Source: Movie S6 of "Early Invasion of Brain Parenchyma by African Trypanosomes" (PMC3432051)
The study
The authors infect mice with fluorescent bloodstream-form African trypanosomes, open a small cranial window over the parietal cortex under anaesthesia, and use intravital confocal microscopy to examine parasites, blood cells and small blood vessels near the brain surface.

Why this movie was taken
It belongs to the day 2 observations at the lower parasite dose. A female C57Bl/6 mouse was given 10^5 T. b. brucei 90-13 expressing mOrange (Tbb-O), by the intraperitoneal route according to the text. Red is the parasites; green is Alexa 647-conjugated albumin injected into the blood, marking the vessel lumen; blue is Hoechst, marking nuclei. Blood cells are not labelled and exclude the green marker, so they look dark; fast-moving objects can be distorted into streaks. Single panel. The paper identifies a postcapillary venule and, at the top, a neighbouring capillary. Frame interval and duration are not given, and no clock or scale bar is visible in the frames supplied.

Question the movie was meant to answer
Where are the parasites relative to the vessels, and how do parasites and blood behave in vessels of different size?

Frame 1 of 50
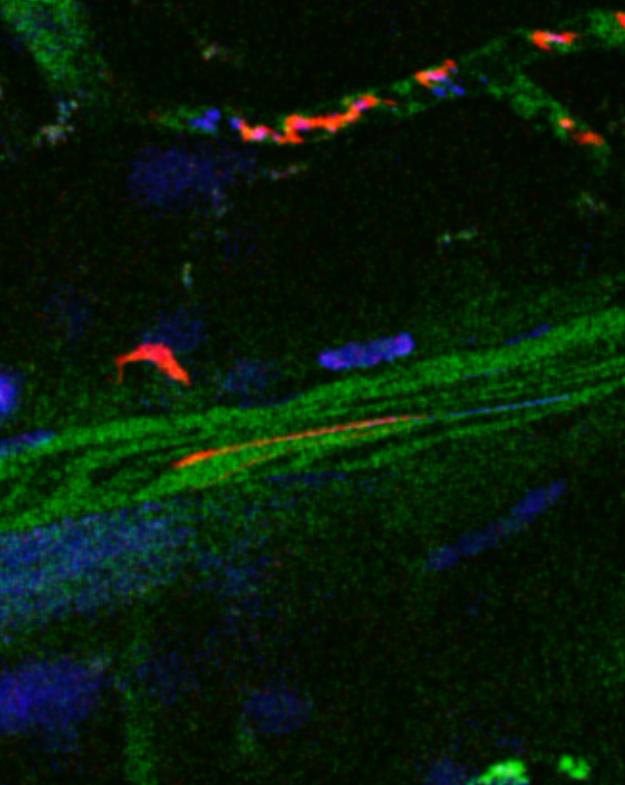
Beneath this mouse's cranial window, African trypanosomes, extracellular flagellates that swim in plasma, share the cortical microcirculation with blood cells. Brain endothelium is normally sealed by tight junctions that hold back albumin and cells. Blood leaves capillaries about one red cell wide and collects in wider postcapillary venules, which in other inflammatory settings are the usual site of leukocyte exit. The movie asks whether, two days after infection, the parasites are still confined to these vessels.

The venule is perfused: labelled albumin fills its lumen, and unlabelled blood cells passing through exclude it as long, dark streaks parallel to the wall. An mOrange parasite in the stream is drawn into a similar streak, probably carried quickly by flow. In the capillary above, several parasites keep compact, kinked bodies with Hoechst-stained DNA inside and occupy much of the narrow lumen, suggesting slower passage or lodging. Elongated nuclei along the venule are probably endothelial or perivascular cells.

One bent parasite lies just outside the venule's albumin column, with no visible plasma around it. It is probably extravascular, although one optical plane cannot exclude an unperfused capillary or separate perivascular space from parenchyma. Its sharp outline suggests it is not being swept along; later frames must test whether it moves independently of the blood.

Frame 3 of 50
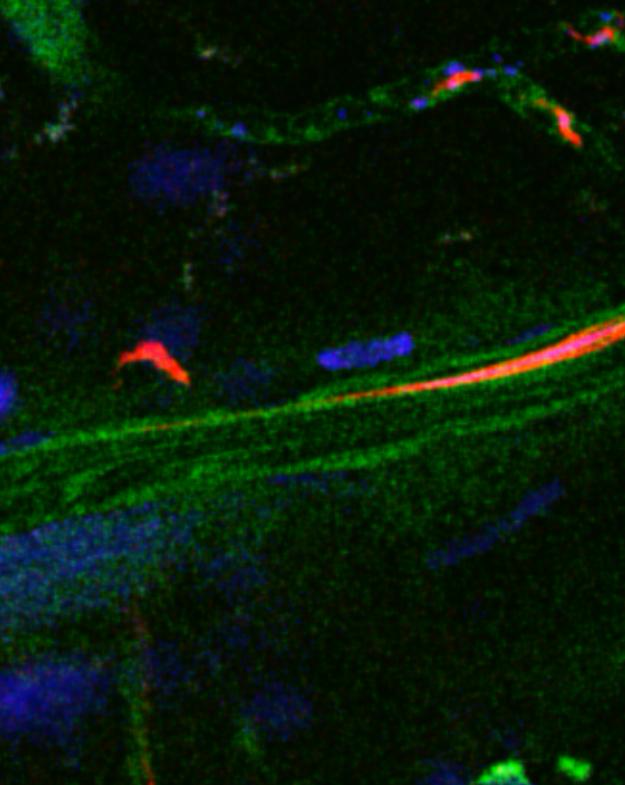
Blood is carrying parasites through both vessels, but at very different speeds. In the capillary, the cluster seen earlier shifts and re-forms, then leaves its left-hand stretch, while kinked parasites remain near the branch. This corrects my suggestion of lodging: most are in transit, though their direction is unclear because individuals cannot be matched between frames. The narrow lumen and queuing blood cells probably slow them enough to keep their body shape. Small Hoechst dots without mOrange remain there, too small for leukocyte nuclei; they may be DNA of dim parasites or of moving ones whose channels no longer align.

In the venule, each frame catches different streaks, now a long one containing Hoechst signal along the upper side, consistent with one or more parasites carried by fast flow; its length is motion distortion.

The bent parasite outside the albumin column has kept its place and nearly its shape, as have nearby nuclei. That supports isolation from the stream, but shows no migration and does not prove it has crossed the vessel wall.

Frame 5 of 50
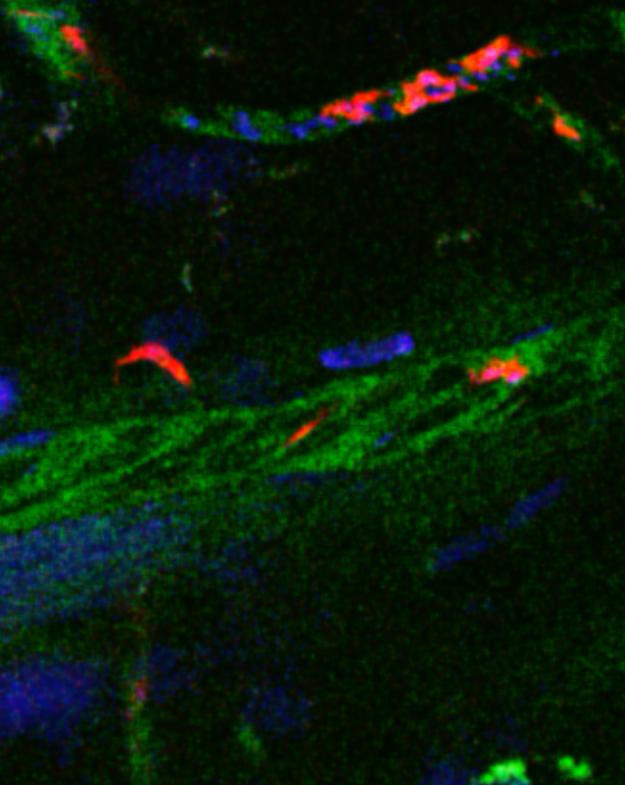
Flow in the venule appears to slow briefly. The blood cells, drawn out into long, parallel dark streaks two frames ago and still so one frame ago, now leave shorter, oblique gaps in the albumin. One mOrange parasite near the upper wall keeps a compact body with Hoechst-stained DNA, and another leaves only a short streak. Because blood cells and parasites change together, slower plasma flow explains this better than a parasite sticking to endothelium. Pressure swings from heartbeat or breathing, or a passing obstruction upstream, could be responsible; the movie does not show which.

In the capillary, a fresh train of parasites packs the stretch before the branch, so the supply is continuous but uneven. One parasite in the descending side branch has barely shifted since the previous note, changing only its shape; it may be lodged, a local exception to the transit I described. A parasite with stained DNA also passes through a thin, faintly perfused vessel below the venule.

The bent parasite outside the albumin column opened into a fuller arch one frame ago and has now returned to its earlier pose, while neighbouring nuclei stayed fixed. This brief flexing does not follow the stream beside it, which strengthens its isolation from flow, but it shows no migration.

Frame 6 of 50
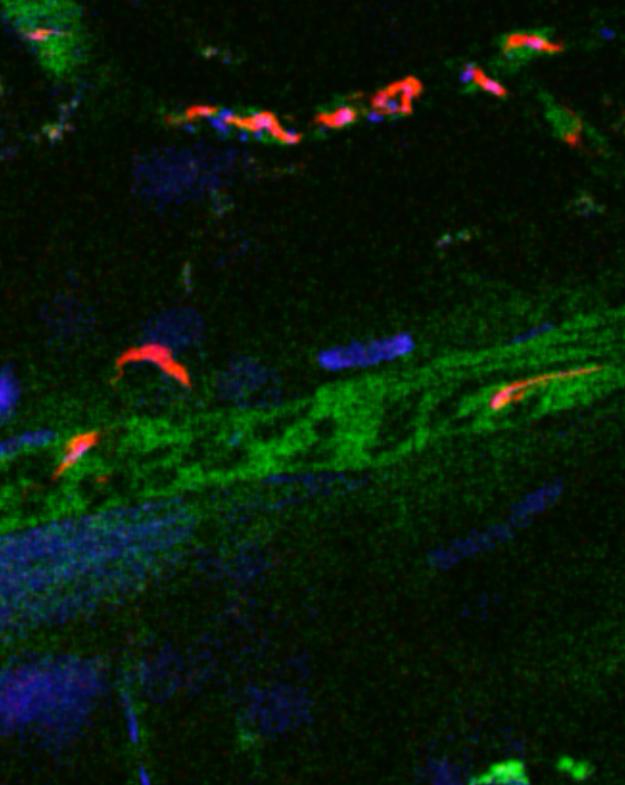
Blood in the venule appears to slow further. Rounded gaps, close to the real outlines of blood cells, now replace the oblique streaks along the downstream-or-upstream left stretch, while the right stretch still has fine parallel streaks. If the scan ran from top to bottom, this sloping vessel was recorded right side first, so flow probably dropped within a single frame. A parasite on the right has a compact end and a long drawn-out tail, and another near the left wall keeps its body shape and stained DNA. A pulsatile dip fits better than adhesion, since blood cells change too.

In the capillary, the packed train has given way to separate parasites, wavy or looped, spaced along the vessel and at the branch, consistent with continued transit. The side-branch parasite now shows only a smaller patch slightly farther down, which weakens my suggestion of lodging, though it could have tilted out of focus or been replaced.

The bent parasite outside the albumin column holds position.

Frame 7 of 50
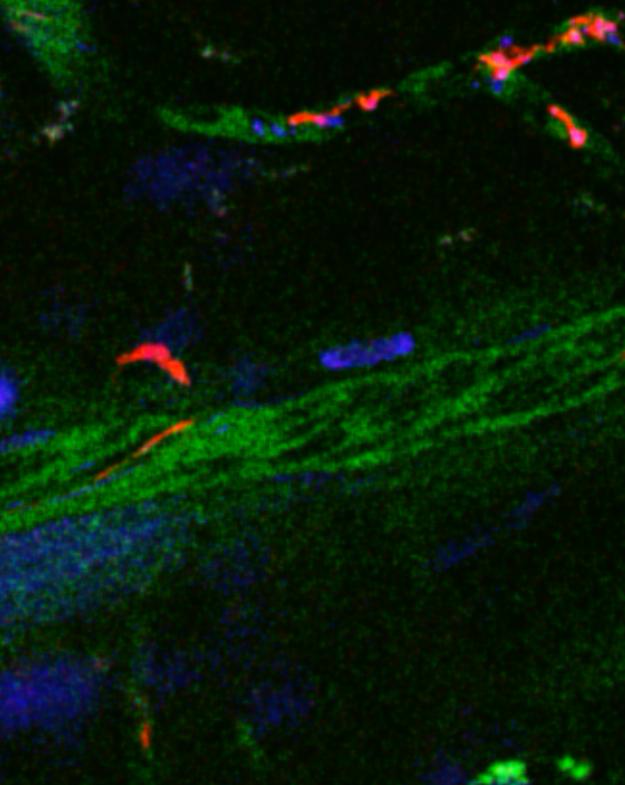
Venule flow recovers only partly. The rounded gaps of the previous frame are drawn out again into oblique dark gaps, longer than before but well short of the straight streaks of fast flow, and a parasite near the left end is drawn into a thin line. Parasites and blood cells lengthening together still favours a change in plasma flow, by heartbeat, breathing or an upstream obstruction, over parasite adhesion.

In the capillary, albumin now fills the left stretch that parasites occupied, showing that this lumen is open and that parasites and plasma alternate in it. Other parasites bunch at the branch and beyond it, where paths divide and crowding is likely. The side branch again holds an elongated parasite with stained DNA, overlapping the earlier patch; it may be the same cell tilting back into focus, so brief lodging remains possible.

A small mOrange body lies in the thin vessel below the venule. Parasite or DNA signal has been seen there in each of the preceding frames since frame 3, so parasites probably pass through this capillary too.

The bent parasite outside the albumin column stays put as flow changes, again without migrating.

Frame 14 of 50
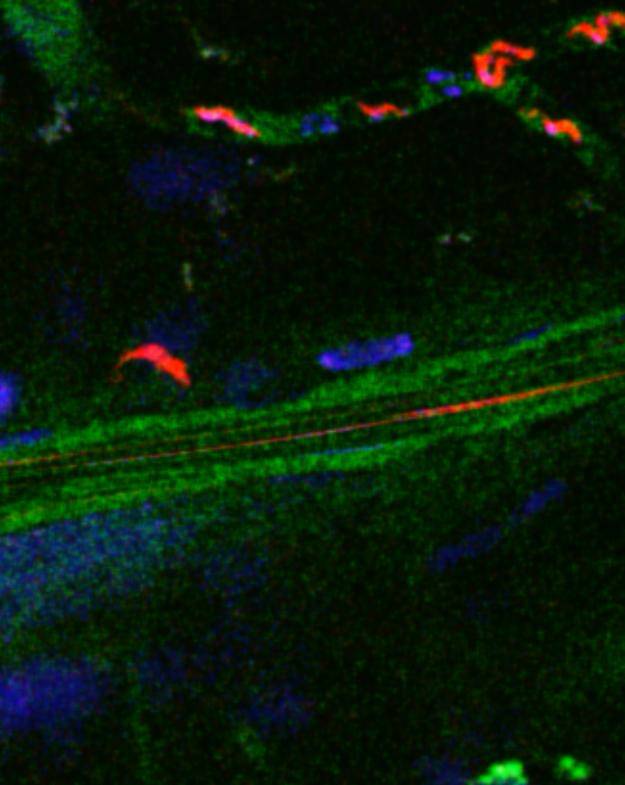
Venule flow repeatedly slows and speeds up rather than passing through a single dip. Soon after the partial recovery, blood cells again left short, net-like gaps in the albumin. Straight streaks, oblique shorter ones and straight streaks then followed. Now one parasite smear containing Hoechst signal runs nearly the whole visible vessel, consistent with fast flow. Repeated swings favour a pulsatile cause such as heartbeat or breathing over one passing obstruction, though without a frame interval the rhythm cannot be assigned.

In the capillary, parasites and plasma keep alternating, while the side branch has held an mOrange body at nearly the same place throughout, its shape changing. That revives lodging, perhaps of a wriggling cell, although successive parasites could look alike. The thin vessel below the venule carried a long parasite streak meanwhile, supporting its identity as a perfused capillary.

The bent parasite outside the albumin column still holds position through these swings, with only its thin end possibly flexing.

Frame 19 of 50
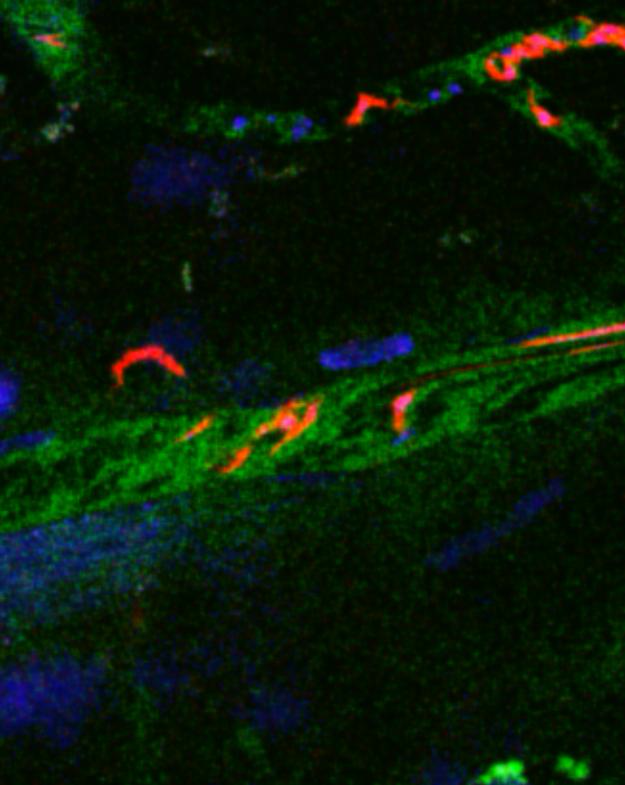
Venule flow passes through another slow phase, and the deceleration again seems to fall within one frame. After the straight streaks, blood cells leave oblique, shorter gaps that lengthen and shorten, then become almost net-like in the middle and left stretches. Several parasites there keep short, compact bodies, some with stained DNA, while those at the right end are still drawn into lines. This repeats the earlier pattern and fits pulsatile flow better than adhesion.

In the capillary, a packed train gives way to plasma and sparse Hoechst dots, while parasites crowd at and beyond the branch. The side-branch parasite remains, displaced slightly toward the branch, so lodging of one wriggling cell is still plausible. Streaks in the perfused vessel at the upper left show that it carries parasites too.

The bent parasite outside the albumin column kept its pose for most of this interval, then within one frame swung into a more even arch that it still holds, while neighbouring nuclei stayed fixed. It is probably flexing actively, though tilting through the focal plane could contribute; it has not migrated.

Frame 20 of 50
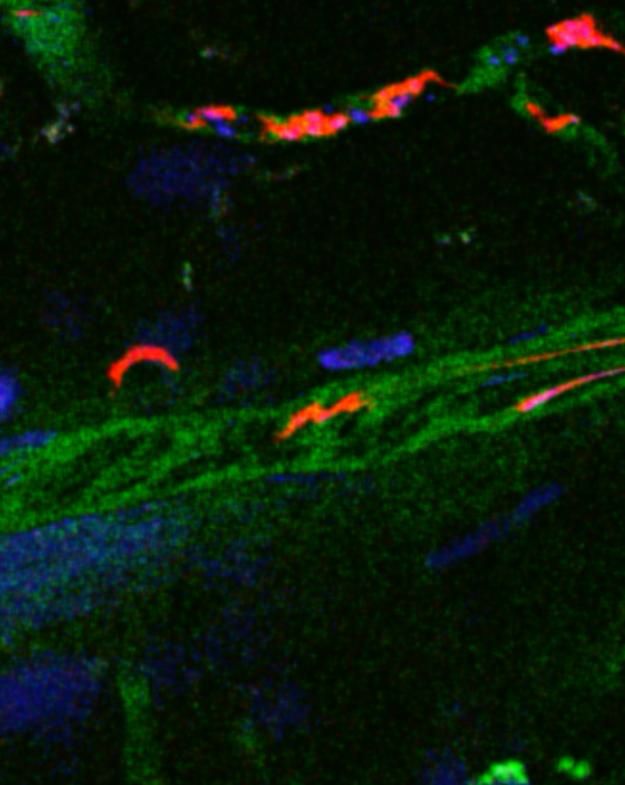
The capillary's parasites travel in bunches with plasma between them. The left stretch, mostly plasma a frame ago, now holds packed clusters, while the branch has cleared to plasma. This would fit the crowd at the branch moving left, but a new train could look the same. Hoechst dots without mOrange have also changed places, now lying at the branch and among the clusters. They therefore travel in the lumen rather than belonging to the wall, and dim parasites remain the likeliest source.

Venule flow is still slow: blood cells leave short, rounded or oblique gaps through the middle and left, much as a frame ago. A mid-vessel parasite has a zigzag outline, from its own undulation or from moving during the scan, while those at the right end remain streaks. The same change from streaks to compact outlines along the vessel therefore occurs in two successive frames.

The side-branch parasite bends in place, supporting a wriggling, lodged cell. The parasite outside the albumin column keeps its arch, its right end slightly drawn in, without migrating.

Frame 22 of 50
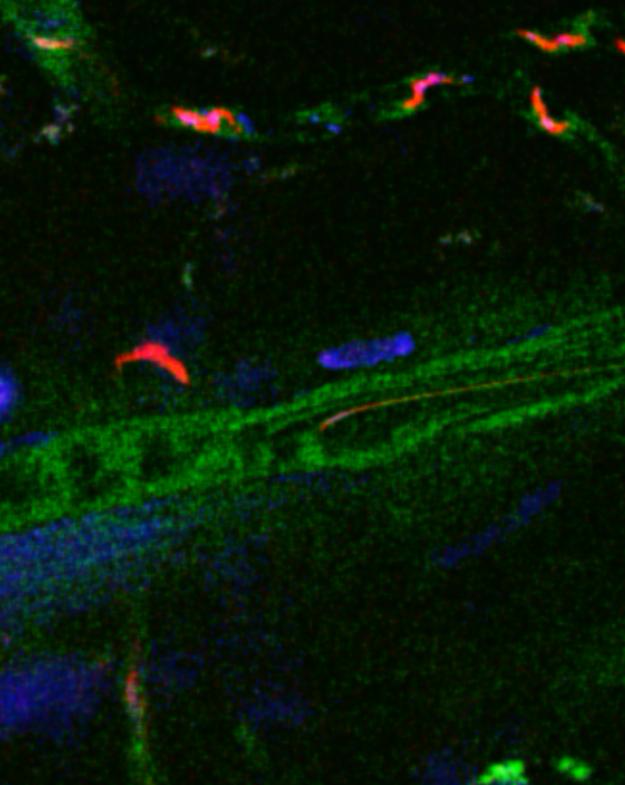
The parasite outside the albumin column is now bending clearly on its own. Its limb facing the venule extends downward while the opposite end lifts and thins, within one frame and with neighbouring nuclei fixed. Trypanosome flexing by the flagellum explains this best, although some tilt through focus may contribute. It remains in the same spot, so this shows a live, motile cell but not migration or wall crossing.

Venule blood speeds up, leaving only straight streaks, then slows: rounded gaps return on the left, while a parasite leaves a long thin line ending in a thicker tip. This repeats the pulsatile pattern.

In the capillary, packed parasites lie before the branch with plasma and Hoechst dots on their left, and then only separate parasites remain. The contents are largely replaced from one frame to the next, so these positions do not show which way the cells travel. The side-branch parasite moves slightly down, then stretches back toward the branch, consistent with wriggling in place. Another parasite with stained DNA occupies the thin vessel below the venule.

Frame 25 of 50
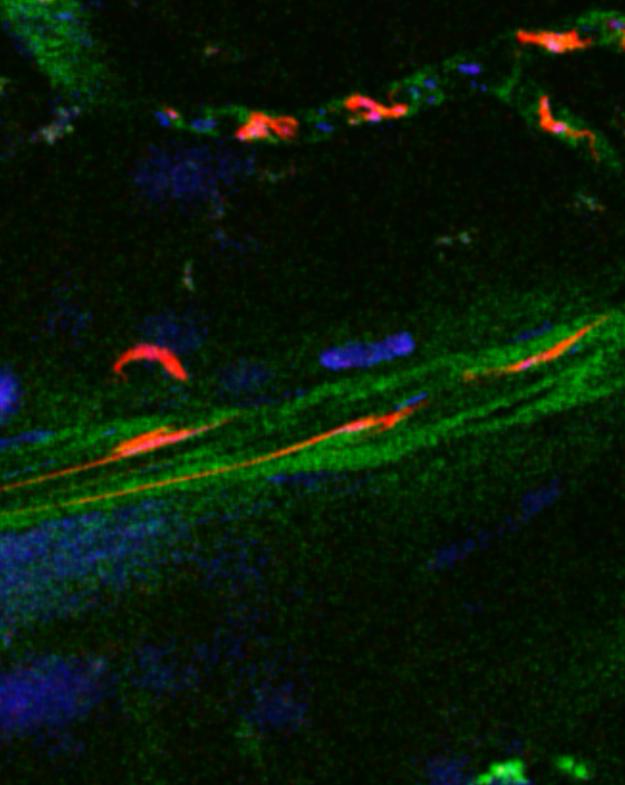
Venule flow quickens, and the parasites catch this within a single frame. After passing only straight blood-cell streaks, the venule now carries three parasites with Hoechst-stained DNA; two keep thick bodies on the right but trail long thin lines to the left. If the scan ran top to bottom, this mirrors the previous note's thin line ending in a thicker tip, which would have been slowing. Such stretching also hints at leftward flow under that assumption.

In the capillary, parasites, plasma and Hoechst dots change places in every frame, and a crowd at the branch is replaced by separate, coiled cells. The direction is still open because individuals cannot be matched. Many cells and dots there lean across the lumen the opposite way to those in the venule, so the two vessels probably carry blood in opposite directions. The side-branch parasite coils and extends in place, again suggesting a wriggling, lodged cell.

The thin vessel below the venule loses its parasite and nearly all albumin signal. A nearby elongated nucleus dims at the same time, so a small focus shift is likely to contribute, besides any intermittent perfusion.

The parasite outside the albumin column rounds its arch and hooks its far end, flexing without migrating.

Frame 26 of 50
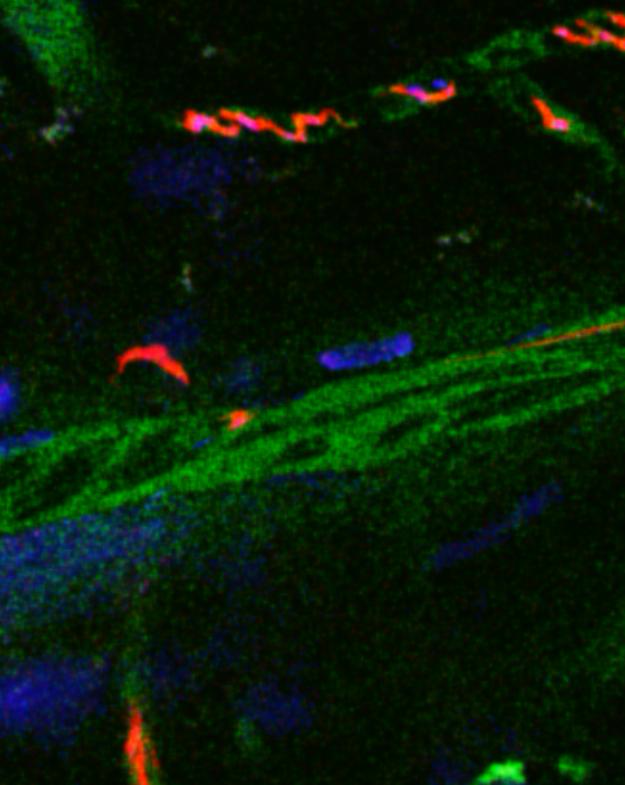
Venule blood slows again straight after quickening. Blood cells now leave short, oblique gaps through the middle and left, and one mOrange parasite near the upper wall is short and compact, while another at the right end is still drawn into a thin line. Assuming top-to-bottom scanning, flow dropped within this frame, so the swings still fit pulsatile flow better than adhesion.

In the capillary, separate parasites replace the clusters, several strung nearly end to end with zigzag bodies and stained DNA, as expected for cells moving single file. Most Hoechst dots without mOrange have gone, so those were in transit too. Leftward passage remains possible, but spacing has changed. The side-branch parasite shortens in place.

A parasite and faint albumin return to the thin vessel below the venule. Intermittent filling could explain this, but a nearby elongated nucleus also looks more complete, so a small focus shift may contribute.

The parasite outside the albumin column flattens its arch and its hooked end fades, through flexing or tilt, without migrating.

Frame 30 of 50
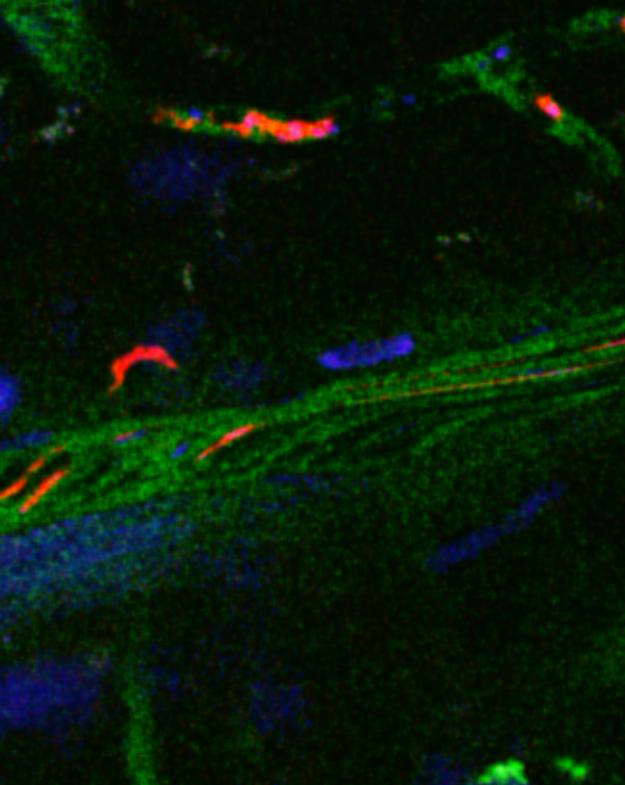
Venule flow runs through another full swing and comes close to stopping. After one parasite is drawn along nearly the whole vessel, blood cells leave rounded, brick-like gaps and a parasite near the upper wall shows its true zigzag outline. Now straight streaks return on the right, while shorter, oblique parasite and blood-cell traces persist on the left. If scanning runs top to bottom, their slant supports leftward flow, slowing within this frame. Blood cells and parasites still change together, as expected from pulsatility rather than adhesion.

In the capillary, sparse parasites and many Hoechst dots without mOrange give way to a packed train left of a plasma-filled branch. The lumen has turned over, but the train's position alone does not show its direction. The side-branch parasite still wriggles in place. Below the venule, the parasite has left and albumin fills the thin vessel, so this lumen is open.

The parasite outside the albumin column draws in its venule-facing limb and extends the opposite one downward beside fixed nuclei. This shifts its outline slightly, probably through flexing, without clear migration.

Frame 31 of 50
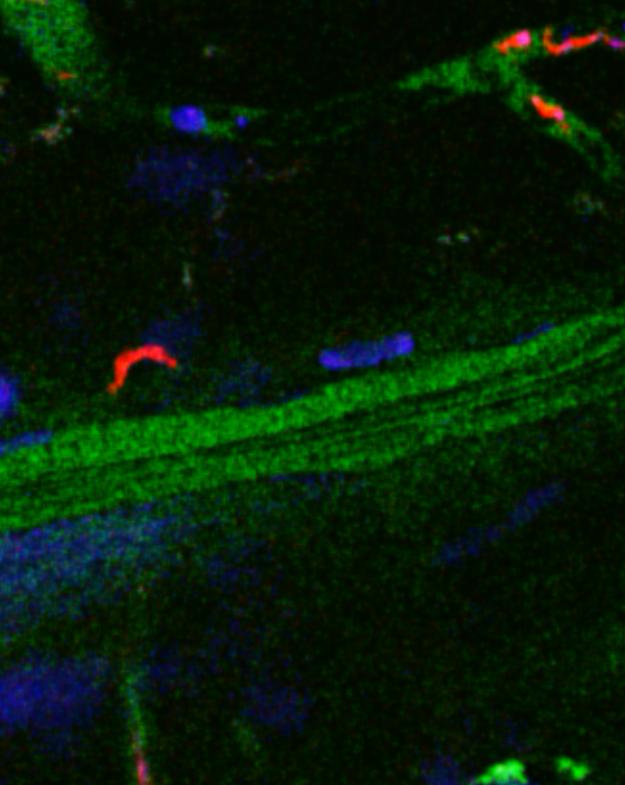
Venule blood is fast again, and its cells now run in a narrow lane. The short, oblique traces on the left have become straight, fine dark streaks near the middle and lower side, while a broad band of nearly cell-free plasma lies along the upper wall. In other small vessels, red cells drift toward the axis and leave plasma at the wall; a plasma-rich stream from an upstream branch could also do this. No parasite is recognisable in the venule, so its supply is uneven too.

In the capillary, the packed train has gone. A rounded Hoechst body, far larger than the parasite dots, now sits in its left stretch, probably a leukocyte nucleus in passage. Beside it, toward the branch, faint plasma lines border a dark core, as blood cells filling the lumen would produce. Other parasites lie beyond the branch, while the side-branch parasite stays put. Another enters view in the thin vessel below the venule.

The parasite outside the albumin column barely changes despite the acceleration, again suggesting isolation from flow.

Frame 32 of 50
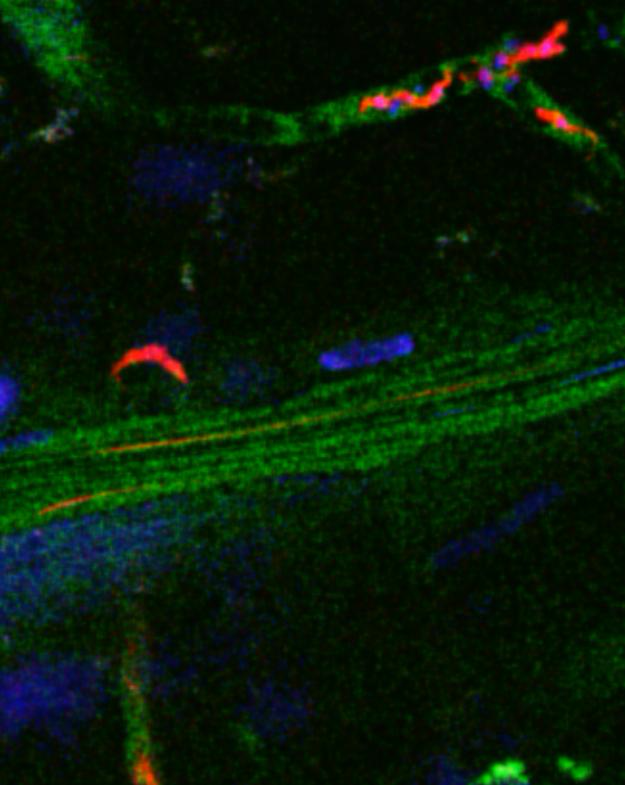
The nucleated cell clears the capillary's left stretch, so this probable leukocyte was passing through rather than plugging the vessel. Plasma now separates the dark gaps left by blood cells there, where they had formed one long core. In other capillaries, stiff leukocytes slow the red cells behind them, so a brief queue may have dispersed here. If the dark core was such a queue, the cell was moving away from the branch, but this is indirect. A coiled train of parasites with stained DNA now lies left of the branch, with more crowded at it. The side-branch parasite only stretches.

Venule flow stays fast, drawing two parasites into long lines. Fine blood-cell streaks now cross the former plasma band, so a passing plasma-rich stream explains it better than steady axial drift of red cells.

Parasite signal persists in the thin vessel below. The parasite outside the albumin column re-extends the limb it had drawn in and thins the opposite one, back to nearly its opening pose, flexing beside fixed nuclei without migrating.

